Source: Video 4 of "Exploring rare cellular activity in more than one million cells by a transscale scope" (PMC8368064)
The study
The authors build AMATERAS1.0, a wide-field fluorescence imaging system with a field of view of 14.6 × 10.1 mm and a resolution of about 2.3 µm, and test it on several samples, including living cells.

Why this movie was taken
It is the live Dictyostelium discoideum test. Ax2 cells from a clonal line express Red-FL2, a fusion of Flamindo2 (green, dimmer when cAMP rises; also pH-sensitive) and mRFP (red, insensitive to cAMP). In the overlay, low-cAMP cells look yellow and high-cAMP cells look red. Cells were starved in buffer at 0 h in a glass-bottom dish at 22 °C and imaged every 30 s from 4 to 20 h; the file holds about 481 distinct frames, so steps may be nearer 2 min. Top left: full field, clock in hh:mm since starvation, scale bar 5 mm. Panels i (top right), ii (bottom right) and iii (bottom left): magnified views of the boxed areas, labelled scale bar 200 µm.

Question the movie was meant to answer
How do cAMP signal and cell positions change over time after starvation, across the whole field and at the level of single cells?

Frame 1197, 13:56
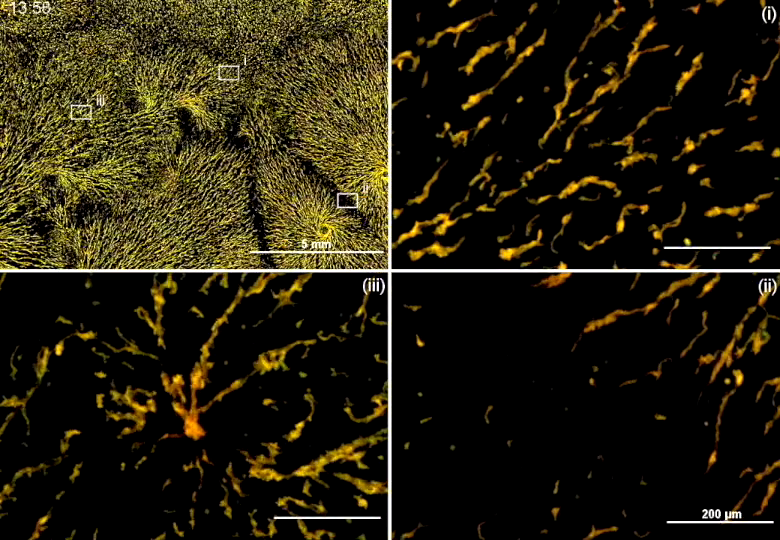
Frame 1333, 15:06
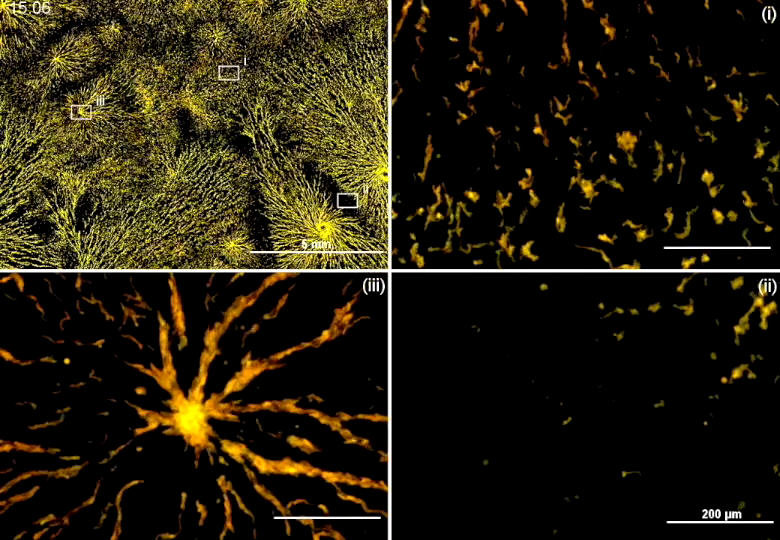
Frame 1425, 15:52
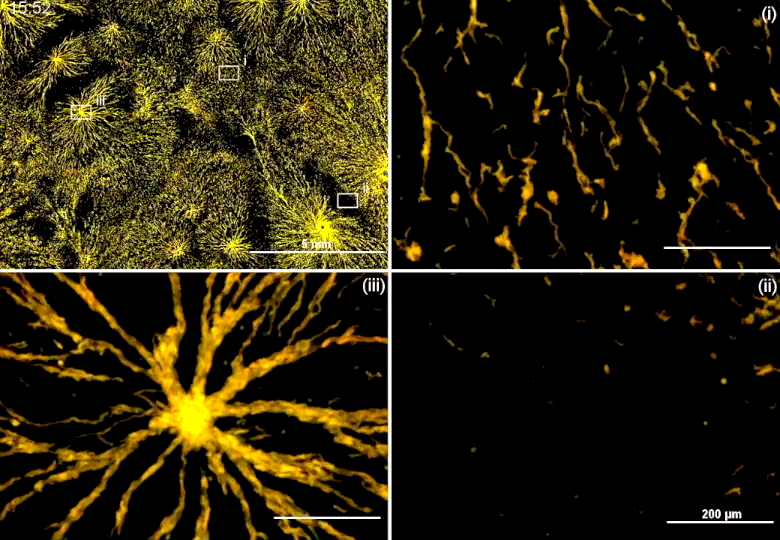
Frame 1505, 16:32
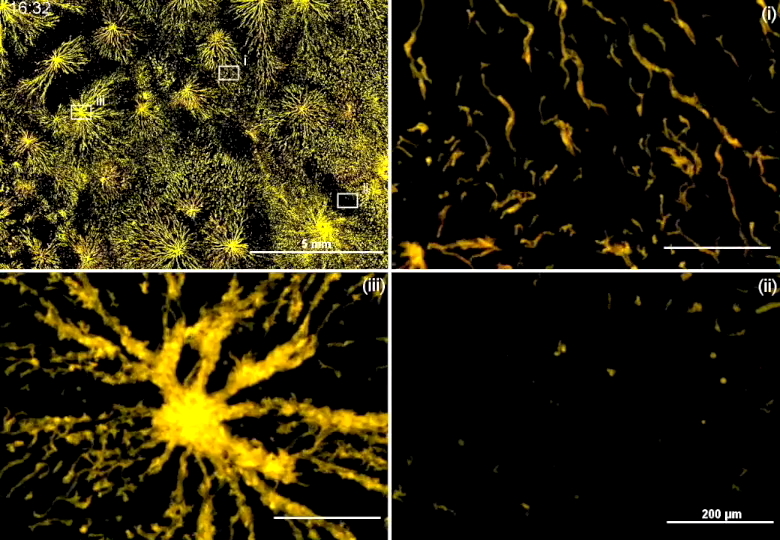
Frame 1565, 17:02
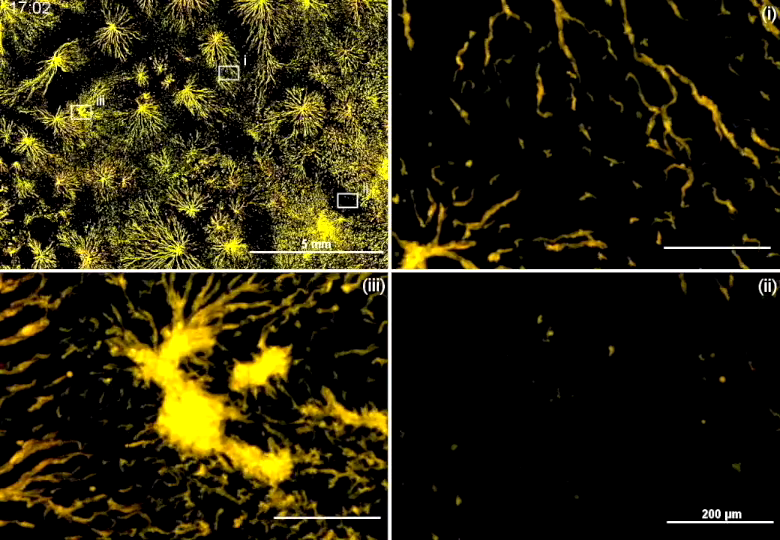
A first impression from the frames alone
Territory size falls sharply after streaming begins, perhaps because the cAMP wavelength shrinks. Seen: more than a dozen rotation centres exist at 8 to 9:30, a few territories several millimetres across at 13:08 to 14:04, then dozens of radial territories about a millimetre across by 17:02 to 17:36. The number of organising centres therefore falls and then rises. Inference from the noted values: about 350 µm/min with a nine-minute period gives a wavelength near 3 mm early, while 150 to 200 µm/min with an eight-minute period gives about 1.2 to 1.6 mm later in area i. Both are close to the territory scale of their time. Slower relay could therefore make the large territories unstable, because outlying cells are free to fire before a distant wave arrives. The late speed comes from one area inside streams, so this is a hypothesis.

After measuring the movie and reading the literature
Big slime-mould territories break up as waves fade
In one dish, starving amoebae first streamed into territories several millimetres wide that then broke into dozens of small ones; the signalling waves had become slower and more closely spaced over an hour earlier, but the break-up itself came as the waves faded and lost order, and what caused it is untested.

The first reader saw large aggregation territories give way to many small ones and suggested that a shrinking cAMP wavelength destabilised the large ones. The territory change is real in this one dish. At 13:30-14:00 cells stream toward roughly 8-10 centres by eye; by 18:00 57 mounds are detected and equivalent territory diameter is 1.8 mm, with a rise in 3 of 3 thirds of the field. The claimed earlier fall in rotation centres is not clear: 12-16 phase defects at 8.5-10 h, 14-19 at 12.5-13 h.

The wavelength claim is half right. Patch fits, checked with synthetic waves, give 3.3-3.6 mm at 8.5-10 h and 2.3 mm at 12.5-13.5 h (58-72 of 96 patches), with the period near 9-11 min; speed drops from about 370 to 230 um/min. The drop precedes fragmentation, as predicted. But it comes with a change of regime: the first waves slow to ~15 min and are lost near 11 h, and the second set is short from 12 h. Wavelength is then flat for an hour while large territories exist. It does not predict mound spacing or mound time, and patches with longer wavelength lose coherence earlier, opposite to the prediction.

What changes at division is the wave itself. Between 13 and 14.5 h amplitude falls by more than half, coherent patches fall from 72 to 7 of 96 and defects rise from 14 to 48; target sources then rise from 1-2 to 9 by 16 h. This order is field-wide only. Patch by patch, coherence loss precedes a nearby mound in 58 of 61, but shuffling gives 94% and loss time does not predict mound time (rho 0.15). The single birth followed, in panel iii, begins at 13:36 at the end of a stream, during the decline and not after it. New pacemakers or stream break-up could therefore cause the wave failure instead. Cause is untested.

Aliasing of a 2.5 min rhythm would reverse direction, yet waves run outward (Fig. 5d). Saturation and clustering may exaggerate the amplitude loss.

The paper shows both stages in Fig. 5a but analyses waves only to 9 h; Fig. 6 concerns entosis. Slowing waves are known (PMC10027319), as are stream break-up and several centres per territory (PMC6592521) and modelled breakdown after clumping (PMC6408547); final density is ordinary (PMC3341216). What remains new is the field-wide order, at near-constant period, from one dish.

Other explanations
1. Wavelength sets the break-up (first reader), 0.15. For: it shortens before division, and late wavelength (2.1-2.5 mm) is near final territory diameter (1.8-2.0 mm). Against: large territories coexist with 2.3 mm waves for at least an hour; wavelength is 2.5 mm as targets spread; it does not predict later mound spacing (rho -0.02, -0.20, 0.04; p 0.84, 0.07, 0.74; 77-83 patches) or mound time (rho 0.00, p 0.99, 61 patches). Patches with longer, not shorter, wavelength lose coherence earlier (rho -0.41, p 0.0009; neighbouring patches are not independent, so p is too small).

2. Stream break-up (counting factor, adhesion, density gaps) or new pacemakers come first and wave failure follows, 0.3. For: the one centre followed is a stream fragment firing during the decline; such break-up is known; the local test does not favour wave failure. Against: field-wide defects and coherence loss precede most targets. Not separable here.

3. Measurement or display artefact, <0.05 for fragmentation and for the wavelength drop. Wave-free frames give amplitude 0.0034; removing the global mode leaves the period; no abrupt loss of sharpness. The size of the amplitude fall is less secure.

4. Two-minute sampling aliases a ~2.5 min period, <0.05. It would reverse direction; fitted waves run away from centres in 80-94% of patches (11-18 per test) at 12.5-14 h and in 11 and 12 of 12 around iii at 15-15.5 h. Fig. 5d shows outward cAMP.

5. Field-wide disturbance (light, temperature, evaporation), 0.1. Loss times spread from 13.5 to 15.0 h over 70 patches, against a single jolt; slow drift cannot be excluded.

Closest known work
Nearest: PMC10027319 (opened, passages read). cAMP waves become more frequent, slower and thinner during aggregation and planar speed halves. Same: slowing as collective motion begins. Differs: there the period shortens; here it is near 9-10 min in both regimes; no territory break-up in the passages read.

PMC6408547 (opened): model in which centres and streams break apart once moving cells clump, unless cell-bound phosphodiesterase is added. Same: breakdown after streaming begins. Differs: simulation.

PMC6592521 (opened): tert-null cells have several wave centres in one territory and fragmenting streams; wild-type streams also break late under counting factor. Differs: mutant on agar, wavelength not measured in the passages read.

PMC3341216 (opened): control Ax2 gives 30.6 aggregates/cm2; ~39/cm2 here (57 in 1.48 cm2) is ordinary.

PMC6478855 (opened): cites a period falling from 8 to 2-3 min; not seen here.

Left as new: in one field, wavelength shortens at near-constant period before large territories form, stays flat while they exist, and they divide as waves lose coherence.

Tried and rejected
Local test of wave loss before mound appearance: 58/61 patches in the expected order but 94% by shuffling, rho 0.15, p 0.25, so not evidence for the explanation. Wavelength against later mound spacing and mound time: no link. Per-pixel phase gradients gave implausibly long late wavelengths, 5-8 mm, replaced by patch fits. Patch fits near an offset target overestimate (1.6-2.2 mm read as 3.2-4.4 mm); values after 16.5 h (3.6-4.5 mm) are discarded, and the 2.5 mm at 15-16 h may also be somewhat high, so a continued wavelength fall then is not strictly excluded. A radial-target test at mound positions gave onsets for only 5 of 25 mounds. First phase script ran out of memory.

